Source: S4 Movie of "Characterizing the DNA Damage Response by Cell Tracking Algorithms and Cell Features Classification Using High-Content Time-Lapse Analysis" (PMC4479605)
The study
The authors film living non-malignant human mammary epithelial cells (MCF10A) before and after X-rays, and use automated tracking to follow the DNA repair protein 53BP1. The cells stably express 53BP1-mCherry, which marks foci associated with DNA double-strand breaks, and histone H2B-GFP, which marks nuclei.

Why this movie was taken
It is one of three example cells given 200 cGy (2 Gy), to compare with cells given 10 cGy. It shows a single cropped nucleus, centred and registered to remove its own shifts and rotation. The single grey channel is presumably 53BP1-mCherry (not stated); frames are presumably maximum projections of 20X z-stacks. Per the caption: frames 1-4 are before irradiation, 15 min apart; frames 5-13 are after it, 5 min apart, with frame 13 at 45 min; later frames are 15 min apart, reaching 9 h at frame 46. This file has 44 frames, not 46, so exact times are uncertain. No scale bar or clock is mentioned.

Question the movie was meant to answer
How do the number, brightness and position of 53BP1 foci in one nucleus change, if at all, after this dose?

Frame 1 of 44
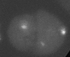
This nucleus belongs to a living mammary epithelial cell, and 53BP1, the presumed source of the signal, is one of its main sensors of broken DNA. Most 53BP1 normally diffuses through the nucleoplasm. From other work, a double-strand break activates ATM, which phosphorylates H2AX; the ligases RNF8 and RNF168 then ubiquitinate the surrounding chromatin. 53BP1 binds that ubiquitin together with methylated histone H4, accumulating as a focus that limits end resection and favours end joining. X-rays at 2 Gy typically cause several tens of breaks per nucleus, so the experiment asks how this pool redistributes and recovers.

Before irradiation, most of the nucleus holds a dim, fairly even pool of 53BP1, but three sites already concentrate it: a very bright focus at the nuclear edge, a broader one inside the opposite half with a faint halo, and a weak, elongated one. The cell therefore carries pre-existing damage or marked chromatin. These are possibly 53BP1 nuclear bodies, which in other cells shelter under-replicated DNA inherited through mitosis, though one frame cannot separate them from fresh spontaneous breaks. A dimmer cleft divides the signal into two lobes, suggesting a folded nucleus or two closely apposed nuclei.

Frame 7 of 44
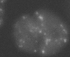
The nucleus is now mounting its break response: 53BP1 has moved from a few pre-existing sites to many new ones. Faint specks first appear in frame 4, which the caption counts as pre-irradiation; given the two missing frames, it may already be post-irradiation. Roughly thirty small foci stand out one frame later, as expected if ATM and RNF168 are marking chromatin at many breaks. A new focus at the nuclear indentation is already the strongest of them. By frame 7, fewer but brighter foci remain, some in clumps, suggesting that each site keeps loading 53BP1 while neighbouring foci merge or blur together and weak ones fade.

The bright edge focus, present in all three earlier frames, shrinks to a haze as the specks emerge. It stays faint in the sharper frames 5 to 7, so a focal shift alone is unlikely. The diffuse pool of 53BP1 does not measurably fall over these frames, so if new breaks compete with the old site, an upstream factor such as RNF168 is a likelier limit than 53BP1 itself. The opposite focus had already flickered, so its loss means less, and the weak elongated focus probably persists. Signal now runs continuously above the cleft, favouring one indented nucleus over two.

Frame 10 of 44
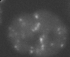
The nucleus is holding its break response near a plateau, with 53BP1 still concentrated at many sites and no sign yet of wholesale clearance. In frame 8 the left lobe again shows many distinct foci, so the drop I read at frame 7 as merging and fading was probably partly a focus effect. Most of these left-lobe foci blur out again in frame 9, so frame 8 is a brief change of focus or tilt, not a burst of new breaks.

Between frames 8 and 9 the centre also changes: one round, bright focus gives way to an elongated chain, while the clump below it, already present in frames 7 and 8, becomes a bright, tapering cluster. Both then largely persist into frame 10. Damaged chromatin usually moves only a fraction of a micron in minutes, so this step more likely reflects the nucleus rolling or deforming, its left side also widening, than breaks actively gathering. Overlap in projection could then make neighbouring foci look fused, though local clustering remains possible.

The central foci border dark, rounded zones poor in 53BP1, plausibly nucleoli. The supposed cleft may therefore be partly a nucleolus.

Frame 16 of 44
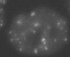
The nucleus is sustaining its repair response roughly 1.5 to 2 h after the dose: 53BP1 still holds at about twenty sites, so the cell has not begun wholesale clearance. Most foci can be followed throughout, including the one at the nuclear indentation, the pair in the right lobe and the bright site between the dark zones. Such persistent sites probably mark slowly repaired breaks, or several breaks close together, while 53BP1 molecules exchange within them.

The central chain changes most. It resolves into several foci, shifts shape, then becomes one broad focus plus a small one by frame 16, when the pair at the lower edge also joins. In other cells, 53BP1 foci can fuse like liquid condensates, but the chain had also spread out in frame 14, so overlap from a turning nucleus could mimic fusion.

The dark zones persist, supporting nucleoli. A neighbouring nucleus at the edge of the view also carries many foci. A neighbour on that side already showed bright foci before irradiation, so its foci cannot all be credited to the dose.

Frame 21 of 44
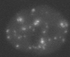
The nucleus is still holding its repair response about 3 h after the dose, and 53BP1 is becoming more unevenly shared among sites. Roughly 25 to 30 foci are resolvable. The apparent rise from frame 16 happens in one step at frame 17, so it more likely reflects sharper focus than new breaks.

A few sites in the upper left, centre and right become larger and brighter, with a haloed, lobed form, while many others stay small. These large sites probably mark slowly repaired or closely spaced breaks whose surrounding chromatin keeps recruiting 53BP1; in other cells, single foci also contain several chromatin nanodomains.

The central site separates into two parts, closes up, then shows two lobes again, so its single focus in frame 16 was probably overlap rather than lasting fusion. The nucleus also widens by frame 20 and its indentation smooths, shifting foci together. Several foci still border the dark, presumed nucleolar zone, suggesting that the breaks lie in chromatin around it.

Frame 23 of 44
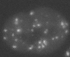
The nucleus is still holding its repair response a little over 3 h after the dose. About 25 to 30 sites remain resolvable, so these two steps bring neither net clearance nor a new wave of breaks. What changes is the grouping of damaged chromatin. The central two-lobed site opens stepwise into separate foci, and the cluster beside the dark zone resolves from one dominant focus with weak neighbours into four or five of similar brightness. This supports the idea that these large sites were several closely spaced repair domains, not one fused body.

The upper-left pair turns from side by side to stacked while most surrounding foci keep their order, as the nucleus widens on that side. The pair's total signal hardly changes, so its domains are being rearranged without losing 53BP1. Nuclear deformation or a slight roll probably changes the projected spacing, though local chromatin movement could contribute.

One focus below that pair brightens and compacts over both steps. It was already bright in frame 20 and broader and dimmer in frame 21, so much of this gain is recovery. The rest may be further 53BP1 loading, although overlapping foci could look the same.

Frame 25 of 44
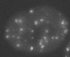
The nucleus is still holding its repair response, now nearly 4 h after the dose, with about 25 sites and no clear net clearance. Its damaged chromatin is being rearranged more than resolved. The compact cluster beside the presumed nucleolar zone stays together in frame 24, then spreads into a chain along that border by frame 25. Two central foci meanwhile close into one and the lower-edge pair becomes a single bright focus. The left edge draws inward as these spacings change, so nuclear deformation or rolling probably contributes, and the apparent mergers need not be fusion.

The left focus I suggested was loading 53BP1 dims over both steps, so that gain was brief or optical. The upper-left pair closes up and is then side by side again, although a faint neighbour brightening could also supply its second member.

A weak focus inside the dark zone becomes clearer, possibly through 53BP1 loading at perinucleolar chromatin or by turning into focus; its late appearance alone does not show a new break.

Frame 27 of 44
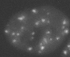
The nucleus is keeping its overall break response just over 4 h after the dose, with about 25 sites still resolvable, but individual sites now seem to be diverging. The focus below the upper-left pair dims again at each step, extending the decline seen since frame 24, and the upper of the two left-edge foci fades by frame 26 and stays faint. Their 53BP1 may be leaving as those breaks are repaired. The two small foci just inside that edge brighten over the same steps, so general bleaching cannot explain the losses, though a local tilt out of focus could.

The upper-left pair closes into one lobed body in frame 26, still lobed in frame 27; after its earlier separations, overlap is as likely as fusion. The perinucleolar chain blurs into a streak above one compact, bright focus. The left side also shifts upward by frame 27, so nuclear turning probably contributes.

The weak focus in the dark zone persists throughout, making it more likely a real repair site than flicker.

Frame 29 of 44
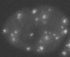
The nucleus now seems to be resolving individual repair sites while its overall response persists, at roughly 4.75 h after the dose. The focus below the upper-left pair, fading since frame 24, is only a trace in frame 28 and is gone by frame 29. The weaker focus in the dark zone and the faint left-edge site also drop out. Such gradual, site-by-site loss fits 53BP1 leaving chromatin as breaks are rejoined and ubiquitin marks are removed. The top and right-edge foci stay bright, probably marking slower repair, so uniform bleaching is unlikely. Loss of focus, or overlap within the dark-zone pair, remains possible.

The upper-left body turns upright in frame 28 and shows two lobes, weakening the case for fusion. The two small left foci also tilt relative to each other as that edge moves outward, so the nucleus is probably deforming or rolling. This could also explain why the perinucleolar streak shows two lobes, then rounds into one haloed focus. With about 22 to 24 sites left, any net clearance is small.

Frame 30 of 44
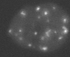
About 5 h after the dose, the nucleus keeps most of its 53BP1 sites, roughly 20 to 23, while some damaged chromatin is regrouped. Beside the presumed nucleolus, the round haloed focus and its two small neighbours give way to a dimmer, V-shaped body. At the right edge, the small focus becomes an arc joined to its bright neighbour. Nearby repair domains may be touching or fusing, but the left edge also draws inward and the upper-left two-lobed body tilts. Nuclear deformation or rolling could therefore bring separate domains into line in projection, and earlier groupings here reopened.

The middle of the three small left-side foci drops to a trace and the one below it dims, while the one above stays compact. This could be local 53BP1 release as breaks are rejoined, but the region is shifting, so one step cannot exclude defocus. The top and top-centre foci brighten together, the top-centre one by more than half, as they move outward; such a parallel step fits a change in depth or tilt better than sudden loading at both. The dark-zone focus remains bright and compact, so its weaker companion's loss has not spread to it.

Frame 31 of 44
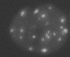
The nucleus is still holding its repair response at about 5.25 h, with roughly 20 53BP1 sites, but it is changing shape, and this accounts for most of the rearrangement. Its upper border dips inward again between the upper-left body and the top focus. The top, top-centre, dark-zone and lower-edge foci all shift the same way, toward the lower edge, the lower ones by less, while the upper-left and right-edge foci stay nearly still. The middle of the nucleus is therefore probably flexing and carrying its chromatin with it.

As the chromatin shifts, the V-shaped body beside the presumed nucleolus opens into a small focus and an elongated one, and the right-edge arc separates from its bright neighbour. Both groupings in frame 30 were therefore probably close contact or overlap, not lasting fusion. The two bright top foci, having brightened together in the previous step, dim and narrow or stretch together, and the bright right-edge focus dims too. Such a shared reversal fits movement or tilt better than 53BP1 release at each.

The trace between the left-side foci disappears, consistent with its breaks being rejoined, whereas the focus below it persists without dimming further, weakening the case for local clearance there.

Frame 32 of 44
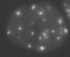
At about 5.5 h the nucleus still holds about 20 53BP1 sites, but a few weaker ones are losing protein while the strong ones persist. The lower left-side focus fades to a trace while the focus above it stays sharp. This revives the case for local 53BP1 release as its breaks are rejoined, which I judged weakened at frame 31. The small focus beside the bright right-edge site also dims sharply, though one step cannot exclude defocus.

The upper border rounds out again and the left side widens, so the indentation is probably a reversible deformation. As it relaxes, the two top foci move back outward and become rounder with little change in brightness, so their stretching in frame 31 probably reflected shape or tilt. The upper-left two-lobed body becomes one round, bright focus, but its earlier reopenings make overlap as likely as fusion. Beside the presumed nucleolus, the elongated focus resolves into a bright and a weaker domain.

A neighbouring nucleus at the edge of the view also carries bright foci. Whether it is one seen earlier is unclear, so it says little about persistence there.

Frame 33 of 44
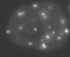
At about 5.75 h the nucleus still holds 53BP1 at roughly 19 or 20 sites, so the response continues with at most slow net clearance. The upper-left body, a single round focus one frame ago, again shows two joined lobes, confirming that its apparent merger did not last and that two repair domains persist there.

Beside the presumed nucleolus, the bright and weaker domains close into one elongated focus, which moves toward the lower edge as the lower-edge focus moves inward. The dark-zone focus shifts the opposite way. Such opposed shifts probably reflect rolling or deformation that displaces chromatin at different depths unequally, though local chromatin movement could contribute. The top-centre focus gains a close second lobe, probably the weak neighbour below it drawn nearer and brighter.

The lower left-side trace fades almost to background, extending its decline and favouring 53BP1 release after repair. The small site beside the bright right-edge focus also stays lost, making transient defocus less likely.

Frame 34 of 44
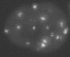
At about 6 h the nucleus retains 53BP1 at roughly 16 to 18 sites, so clearance remains slow and is strongest at weak foci. The faint upper-right focus fades almost to background, the small one beside the perinucleolar pair drops to a trace, and the lower-left trace is no longer evident. The brighter lower-left focus near the nuclear edge also loses about a third of its signal. This fits 53BP1 release as breaks are rejoined, but defocus could contribute, because the nucleus is clearly reshaping.

The top-centre, right and perinucleolar foci shift toward the lower edge while the dark-zone focus shifts the opposite way and the left edge extends outward, strengthening the case for rolling or shear between depths. The top-centre pair closes into one elongated body, so overlap is again as likely as fusion. The bright right-edge focus stretches, and a small inner focus resolves into two dim parts.

A weak focus lies beside the lower-right focus. It is on the other side of the right-edge site from the neighbour lost earlier, so it does not show that the neighbour persists.

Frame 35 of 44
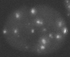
At about 6.25 h the nucleus still concentrates 53BP1 at roughly 15 to 17 sites, and its slow clearance continues. The lower-left focus, which had held its brightness until about half an hour ago and dimmed in the previous frame, drops to about a quarter of that level, and the small one right of the dark-zone focus dims. A decline over two steps at the lower-left site favours 53BP1 leaving rejoined chromatin, but defocus remains possible while the nucleus is reshaping.

The upper, left and dark-zone foci now shift together toward the lower edge as the upper border lowers, while the right-side foci barely move. The nucleus is therefore probably deforming unevenly rather than only shearing between depths, as I inferred when the dark-zone focus moved the opposite way.

The top-centre body reopens into a bright and a weaker lobe, so its merger in frame 34 did not last; the upper-left pair instead closes into one body. The top and right-edge foci remain bright, consistent with slower repair. A neighbouring nucleus at the edge of the view carries foci too.

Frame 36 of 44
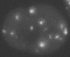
At about 6.5 h the nucleus still concentrates 53BP1 at roughly 14 to 16 sites, and this step brings close contact or overlap between repair domains more than clearance. The perinucleolar and lower-edge foci, which drew together after frame 33 and parted slightly in frame 35, become one round, bright, haloed body midway between their former positions. Their combined signal is unchanged, so the lower count here should not be read as repair. Fusion is possible, but earlier mergers in this nucleus mostly reopened, so overlap is at least as likely.

The dark-zone focus moves toward the upper border while the inner left focus moves outward and the top-centre pair shifts right and closes up. These divergent movements fit renewed rolling or uneven deformation. The weak focus beside the lower-right focus, a smear one frame ago, is resolved again, so it is a site turning into view, not a new break.

The left-edge focus dims and becomes lobed, perhaps through 53BP1 release or tilt. The top and right-edge sites stay bright, consistent with slower repair.

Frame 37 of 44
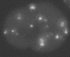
At about 6.75 h the nucleus still concentrates 53BP1 at roughly 15 to 17 sites, and closely spaced repair domains separate again, so the lower count at frame 36 did not mark clearance. The single perinucleolar body opens into two bright, touching domains that share one haze and keep the same combined signal, making overlap or brief contact more likely than lasting fusion. The top-centre pair also separates into a bright focus and a weak one.

The lower border now dips inward, while the top focus moves outward to the upper border and flattens. The top-centre and dark-zone foci shift the same way, but the right-edge focus barely moves, so uneven deformation again probably re-spaces the chromatin.

The right-edge focus, until now one of the brightest and steadiest sites, loses about a third of its signal and most of its upper lobe. That could be the start of 53BP1 release at a slow site, though one step cannot exclude tilt. The left-edge focus brightens, so its earlier dimming was more likely tilt. The upper-left body dims into a soft focus with a faint upper lobe, and the inner right focus becomes two weak parts; local release or defocus could explain either.

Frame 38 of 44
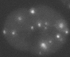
At about 7 h the nucleus still concentrates 53BP1 at roughly 15 sites. This step mainly reverses the previous deformation. The upper border lowers and the inward dip of the lower border relaxes, while the top, top-centre and perinucleolar foci all move toward the lower edge. Foci at the left and right edges barely shift, so the middle of the nucleus is probably flexing back, perhaps under cytoskeletal force, and carrying its chromatin with it.

The flattened top focus becomes compact and round again with almost the same total signal, so its stretching reflected shape or tilt, not changed 53BP1 loading. The two perinucleolar domains close into one bright body with a tail, consistent with renewed overlap or contact.

The right-edge focus dims for a second step, to little more than half its signal at frame 36, and does not recover as the nucleus flexes back; 53BP1 release there becomes more likely. Its haloed neighbour just inside brightens, so tilt or overlap may still account for part of this. The weak inner-left focus disappears and the two weak inner-right parts become one, through release, defocus or overlap. A faint focus at the lower edge, seen in frame 36 and then only as a haze, is visible again.

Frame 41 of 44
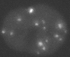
Between about 7 and 7.75 h the nucleus loses 53BP1 from selected sites, and these now include a formerly strong one. The right-edge focus, among the brightest until frame 36, dims at every step to a trace, about a tenth of its signal then. It stays in place at the nuclear edge throughout, so slow 53BP1 release as its breaks are rejoined is likely, though rolling around the edge remains possible. The small focus at the upper border of the dark zone, probably the one I have followed there for hours, fades in frame 39 and is absent in both later frames. The top focus meanwhile brightens, arguing against general bleaching, and the haloed focus just inside the right edge stays bright.

The perinucleolar body opens into three domains in frame 39; two close into a haloed focus by frame 41, while the third stays separate. The tail in frame 38 was therefore probably a distinct repair domain. Because this separation adds a site, the total of roughly 14 or 15 hides the loss.

The left edge moves outward and the lower-right focus dims as its neighbour brightens, consistent with continued tilt or deformation.

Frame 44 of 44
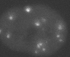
Between about 7.75 and 8.5 h the nucleus continues its selective clearance. The small focus below the faint upper-right one and the one beside the perinucleolar cluster dim at each step to traces, and the right-edge site, one of the brightest until about frame 36, is gone from frame 42. This steady decline fits 53BP1 release as breaks are rejoined, and the right-edge loss shows that clearance is no longer limited to weak sites, though drift in depth cannot be excluded. The haloed focus just inside that edge also dims by about a quarter and becomes more diffuse, perhaps an early sign that another slow site is resolving.

The haloed perinucleolar focus elongates and then splits into two lobes, so its merger in frame 41 was again temporary or overlap. The left side stretches outward, carrying its foci with it; the left-edge focus is partly cut off, not lost.

From roughly thirty foci soon after the dose, about 13 clear ones remain. The top, upper-left and top-centre foci persist, probably marking slowly repaired or clustered breaks, so recovery is unfinished when the movie ends.

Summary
53BP1 diffuses through the nucleus until a double-strand break marks nearby chromatin (in other work, through ATM, γH2AX and RNF168), where it accumulates as a focus and favours end joining. Before irradiation this nucleus holds an even pool plus about three pre-existing foci (frame 1). Specks appear at frame 4 and roughly thirty foci one frame later, within minutes of the presumed exposure. The bright edge focus fades as they emerge, while the diffuse pool does not yet fall. About 20 to 30 sites then persist for some 4 h (25 to 30 at frame 23), while some grow larger and haloed. From about 4.5 h, foci fade one by one: roughly 20 sites remain at frame 31 (about 5.25 h), 15 to 17 at frame 35 (6.25 h) and 13 at frame 44 (about 8.5 h). Most lost foci are weak, but the bright right-edge site also fades between frames 36 and 42. Recovery is therefore slow, selective and unfinished. Throughout, the nucleus deforms and probably rolls, regrouping its damaged chromatin. Times are approximate, and up to half an hour later, because two frames are missing.

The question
Partly answered. Number: foci rise about tenfold after irradiation (frame 1 versus frames 5 to 8), plateau, then fall to about 13 (frames 23, 31, 35, 44), still above the starting three. Brightness: early foci are small; later, fewer sites are larger and brighter, and the top focus keeps gaining until frame 42. X-ray foci in other cells also decline from about 2 h and gain intensity (PMC7555951). Position: most foci roughly keep their neighbours, shifting with nuclear deformation. Apparent mergers usually reopen (frames 31 to 38) and conserve total signal where the perinucleolar pair joins and parts (frames 35 to 37), so lasting fusion is not shown. Projection, focus and overlap limit counts, and frame 4 blurs the exposure time. In the companion movies, the other two 2 Gy nuclei also reach about 20 or more foci and fall to about ten or fewer, whereas the three 10 cGy nuclei mostly hold fewer than ten. This fits a dose effect on number, but six example cells without an unirradiated control cannot establish it.

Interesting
1. Pre-existing focus loss. The brightest pre-irradiation focus faded as new foci appeared. The diffuse 53BP1 pool was not measurably depleted then, so competition for RNF168 or ubiquitin marks is likelier than a shortage of 53BP1. The large pre-existing focus in another 2 Gy nucleus also dims, more slowly. Low confidence; coincidental resolution is possible. Test: image many cells in 3D with sham irradiation, and overexpress RNF168 or 53BP1.

2. Repeated regrouping beside the dark, presumed nucleolar zone. Domains there join and separate for hours, which could reflect brief contact between repair domains without stable fusion, or one loose focus changing shape, as amorphous 53BP1 foci do in other cells (PMC12461648). Regrouping is clear, contact uncertain, because rolling alone could cause it. Test: fast confocal or lattice light-sheet imaging with a nucleolar marker, using H2B-GFP to subtract nuclear motion, and 1,6-hexanediol as a cautious condensate probe.

3. Bright foci with different fates. The top, upper-left and top-centre sites last to the end, possibly marking clustered or heterochromatic breaks, yet the equally bright right-edge site fades in about 1.5 h. Brightness alone therefore does not predict persistence. Moderate confidence in the fates, low in cause; rolling at the edge may contribute. Test: track foci in 3D, then fix the same cell for γH2AX, RPA and H3K9me3, and compare ATM or DNA-PK inhibition.

